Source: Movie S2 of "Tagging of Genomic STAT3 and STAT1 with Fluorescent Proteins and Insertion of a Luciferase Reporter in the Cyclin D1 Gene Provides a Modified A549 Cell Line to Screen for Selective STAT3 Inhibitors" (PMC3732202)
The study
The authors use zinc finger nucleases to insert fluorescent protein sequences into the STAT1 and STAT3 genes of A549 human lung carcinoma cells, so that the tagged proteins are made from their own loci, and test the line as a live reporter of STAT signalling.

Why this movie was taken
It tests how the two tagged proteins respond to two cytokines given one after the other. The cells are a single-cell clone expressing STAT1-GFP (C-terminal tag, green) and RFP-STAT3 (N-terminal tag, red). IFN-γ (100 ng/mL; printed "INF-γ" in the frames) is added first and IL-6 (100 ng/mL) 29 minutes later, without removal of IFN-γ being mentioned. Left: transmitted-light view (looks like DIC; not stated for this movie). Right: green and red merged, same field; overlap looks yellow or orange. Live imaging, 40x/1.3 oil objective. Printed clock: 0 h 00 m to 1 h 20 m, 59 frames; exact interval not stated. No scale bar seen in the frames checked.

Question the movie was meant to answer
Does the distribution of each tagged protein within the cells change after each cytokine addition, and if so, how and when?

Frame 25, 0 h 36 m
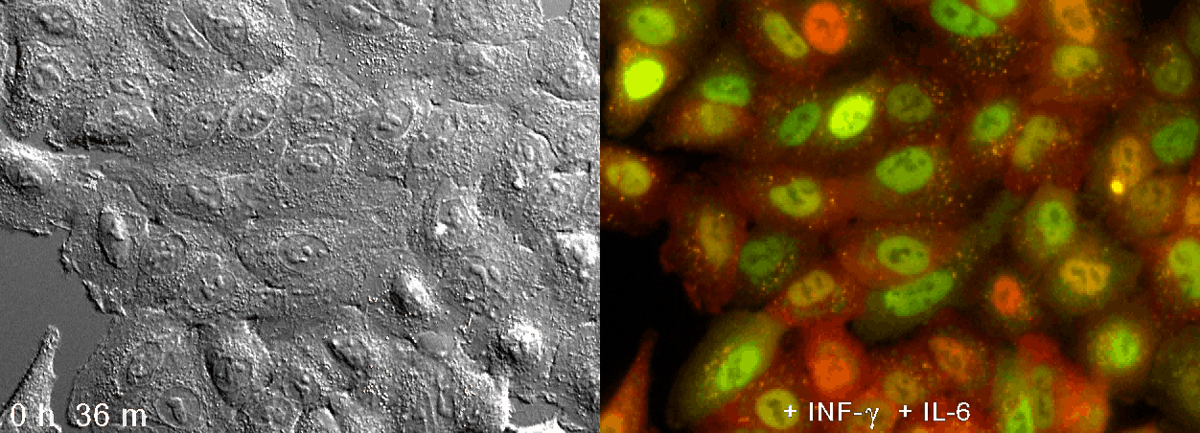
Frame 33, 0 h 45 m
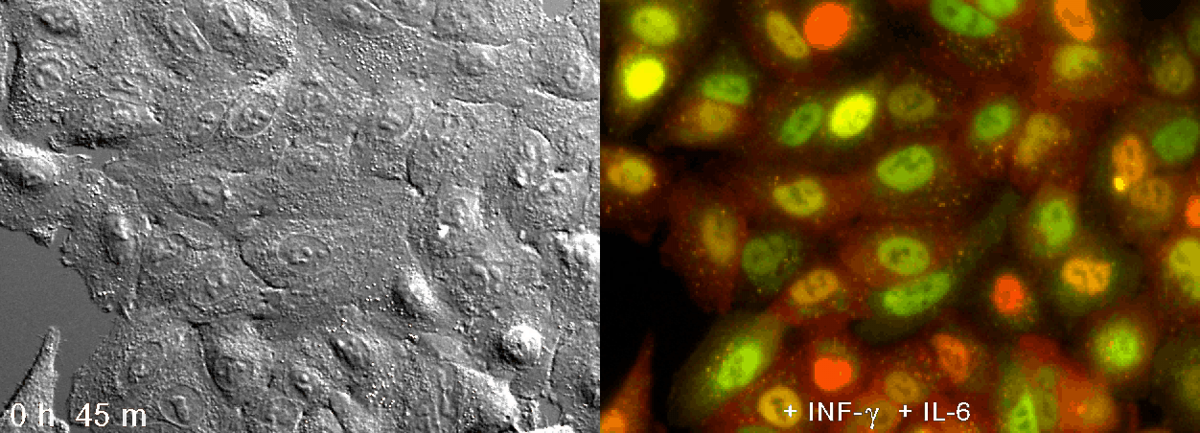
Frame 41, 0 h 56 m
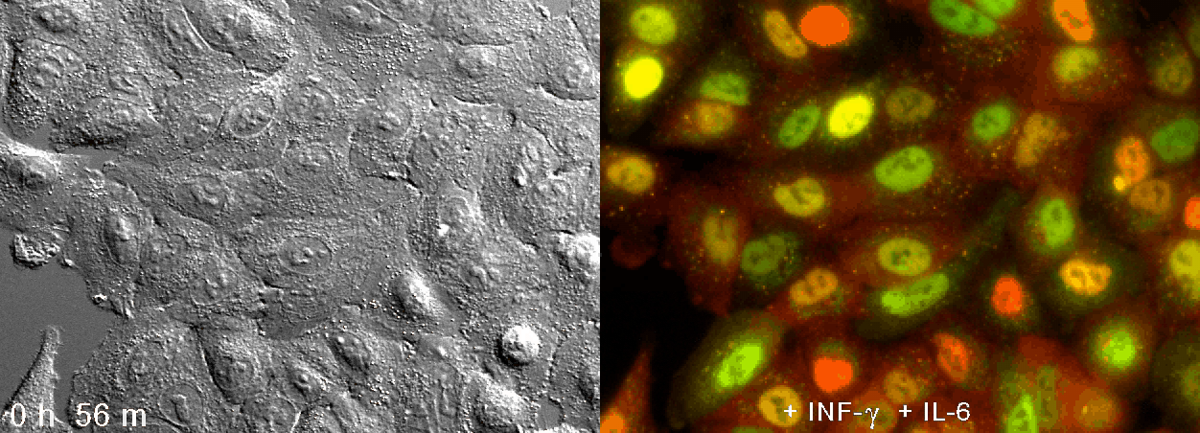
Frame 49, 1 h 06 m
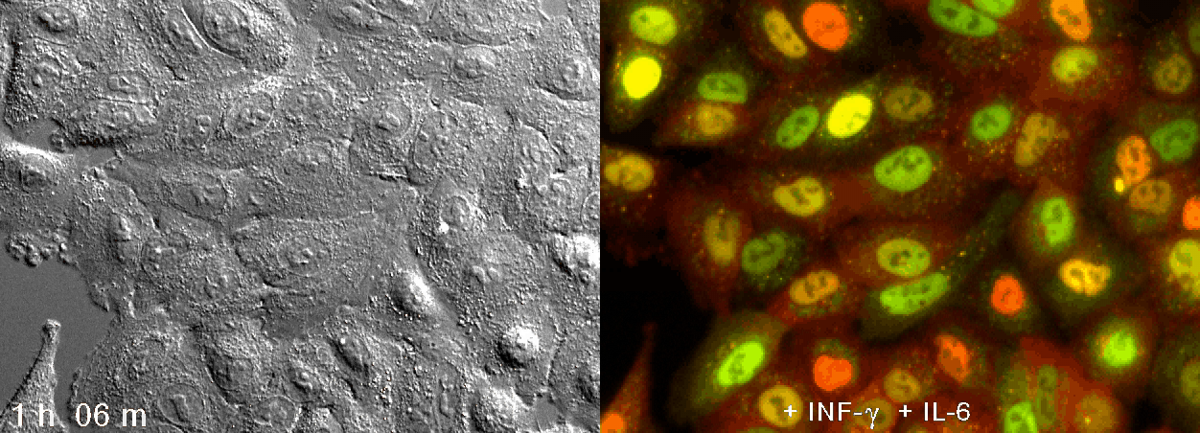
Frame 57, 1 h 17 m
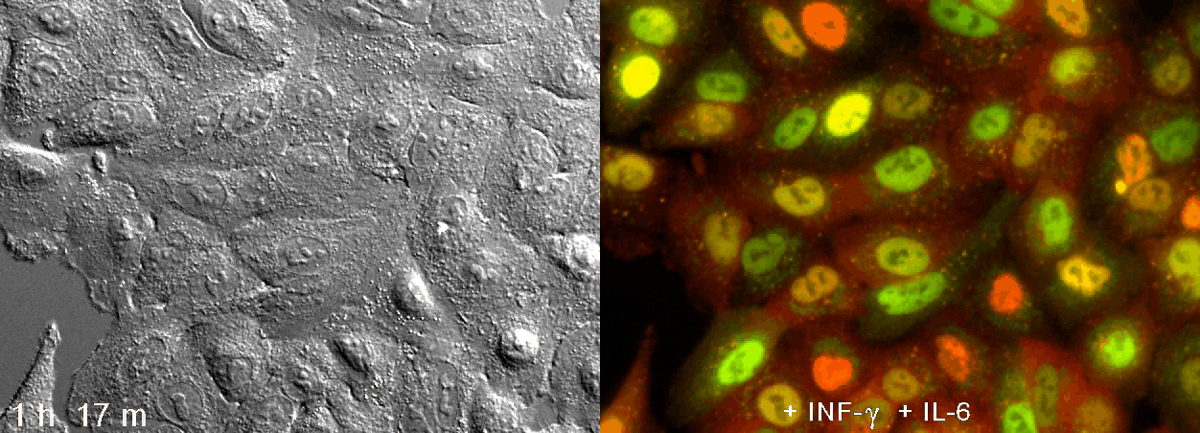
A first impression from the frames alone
Nucleus and cytoplasm end up with opposite STAT balance, suggesting cells differ in which cytokine they answer, not only in how much of each STAT they make. Frames: after IL-6, several STAT1-dominated nuclei sit in cytoplasm that still looks STAT3-dominated. Around the compact STAT3-dominated nucleus and the lobed mixed nucleus, the remaining cytoplasm looks relatively STAT1-rich. Expression differences alone predict the same bias in both compartments. Inference: some cells send most of their STAT1 but little STAT3 to the nucleus and others do the reverse, as if receptor or JAK supply or a local inhibitor differs within one clone. The notes attributed the differing nuclei mainly to expression. Each compartment naturally looks depleted of the protein that moved, so the key test is whether the fractions moved differ between cells. Overlapping neighbours, puncta and out-of-focus light could also mimic this.

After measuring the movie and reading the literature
Cells of one clone import STAT3 unequally
In one engineered lung cancer clone every measured cell moved some fluorescent STAT1 and STAT3 into its nucleus, but cells with similar starting STAT3 brightness gained unequal amounts in the nucleus after IL-6, by a median of 1.7-fold between matched cells.

The decisive tests cannot be run on these files: separate raw channels, whole-cell nuclear fractions, an untagged autofluorescence control and phospho-STAT or receptor staining. What follows rests on merged 8-bit video.

When this A549 clone receives IFN-gamma and then IL-6, its nuclei end green, yellow or orange-red. The reader proposed that cells differ in which cytokine they answer, since nucleus and cytoplasm show opposite balances.

Half of the picture holds. Eleven of 29 cells finish with a STAT1-dominated nucleus in STAT3-dominated cytoplasm; none shows the absolute reverse, and 4 of 29, including the compact and lobed nuclei, reverse only relative to the sheet. Opposite balance is weak evidence anyway, because a compartment loses what moves out. Expression matters greatly: starting cytoplasmic balance predicts final nuclear balance (rho 0.72).

Does the share moved differ? For STAT3, probably, and by degree. Every nucleus gained some red (34 of 34). Among 45 pairs matched for both starting levels, red gains differ by a median of 1.7-fold; at least 12 pairs differ 2.4-fold or more, only 7 reach 4-fold, and 4 of those share one cell. The clearest pair touches: cells 38 and 46 gain equal green but 24 and 102 units of red. Starting red does predict gain, weakly (rho 0.44; R2 0.19 in a linear fit). The spread survives local background correction, and Figure 5A's separate channels show it.

The opposite class is missing. STAT1 entered every nucleus measured here (34 of 34) and in S1 (36 of 36). STAT1 gain is more uniform than STAT3 gain in this movie, but not in S1 (CV 0.41 against 0.45). The two efficiencies are uncorrelated here (N:C rho 0.00), yet relative gains correlate in S1 (0.49), so they share some variation.

Unequal STAT3 gain recurs with both cytokines together and with IL-6 alone, where 6 of 18 nuclei gained strongly and 12 little; IFN-gamma pre-treatment is therefore unnecessary. Nuclear area, Hoechst signal and neighbourhood do not explain red gain, though STAT1 gain rises with nuclear area.

Receptor, JAK, inhibitor or tagged-to-untagged differences are untested. Widefield haze could account for much of the spread. The paper shows the images but reports averages and selectivity. Isogenic variation in IL-6/STAT3 (PMC6338669) and IFN-gamma/STAT1 responses (PMC3220678) is known; what remains is the paired live comparison, a new case of a known kind.

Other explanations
A. Expression only, equal fractions moved. For: rho 0.72 between starting and final balance in S2 and S1; gains rise with starting level (red 0.44, green 0.70). Against: matched pairs. About 0.17 as the whole story; a certain contributor.
B. Additive out-of-focus red, overlap or autofluorescence making starting red a poor measure of STAT3. For: widefield, local red floor about 50 of 107 for cell 20, no untagged control; weak link of gain to starting red is also what this predicts. Against: local-floor correction, the adjacent 38/46 pair, cell 55. About 0.2; certainly inflates the effect.
C. Ring depletion by import. Red lost follows red gained (rho -0.69); explains the contrast of colours but not unequal shares.
D. Nuclear size or cell cycle. Red gain against area -0.01; S1 against Hoechst -0.11, area 0.00. Green gain does rise with area in S2 (0.52, p=0.004), so geometry matters for STAT1. About 0.05 for red.
E. IFN-gamma pre-treatment damping IL-6. Against: S3 without IFN-gamma; no negative N:C correlation. About 0.03.
F. Variable tagged:untagged STAT3 or gene copies in aneuploid A549 (authors' remarks). Untested; a possible mechanism inside the best explanation.
G. Uneven cytokine delivery. Nearest neighbours no more alike than chance (p=0.41 red, 0.67 green). About 0.02; a coarse test.

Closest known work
Nearest, PMC6338669 (opened in passages): isogenic mouse fibroblasts, flow cytometry; STAT3 amount and Hyper-IL-6-induced pSTAT3 vary strongly, with pSTAT3 depending weakly on STAT3 amount at low dose and more at high dose. Same: isogenic IL-6/STAT3 variation not fully set by STAT3 level. Differs: fixed cells, phosphorylation.
PMC3220678 (opened in passages): live HeLa with overexpressed STAT1-YFP; heterogeneous N:C response to IFN-gamma, lower at higher STAT1. Differs: one STAT, overexpressed, no IL-6.
PMC3599299 and PMC8099432: title and opening only, crosstalk and competition for receptor sites.
Left as new: per-cell comparison of nuclear import of both endogenously tagged STATs in the same living cells. Not found in 9 searches, which match titles and abstracts only.

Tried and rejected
Two opposed cell types: N:C values are continuous and uncorrelated, and 0 of 29 cells show the absolute reverse. STAT1/STAT3 competition: no negative N:C correlation; raw gains -0.18, p=0.35. Full independence: also rejected as a general claim. S1 relative gains correlate 0.49, p=0.0025, and in S2 with local floor 0.32, p=0.09. STAT1 generally more uniform: true in S2 only; S1 CVs are 0.41 green and 0.45 red. Nuclear size/cell cycle for red, neighbourhood, prior IFN-gamma: no support. S3 relative gains (CV 1.6) not used as effect size because red brightness falls and nuclei were hand-placed. Earlier wording withdrawn: 'not STAT1', 'sister cells', and '4- to 12-fold' as a typical difference. Nuclei were over-split and merged by hand.

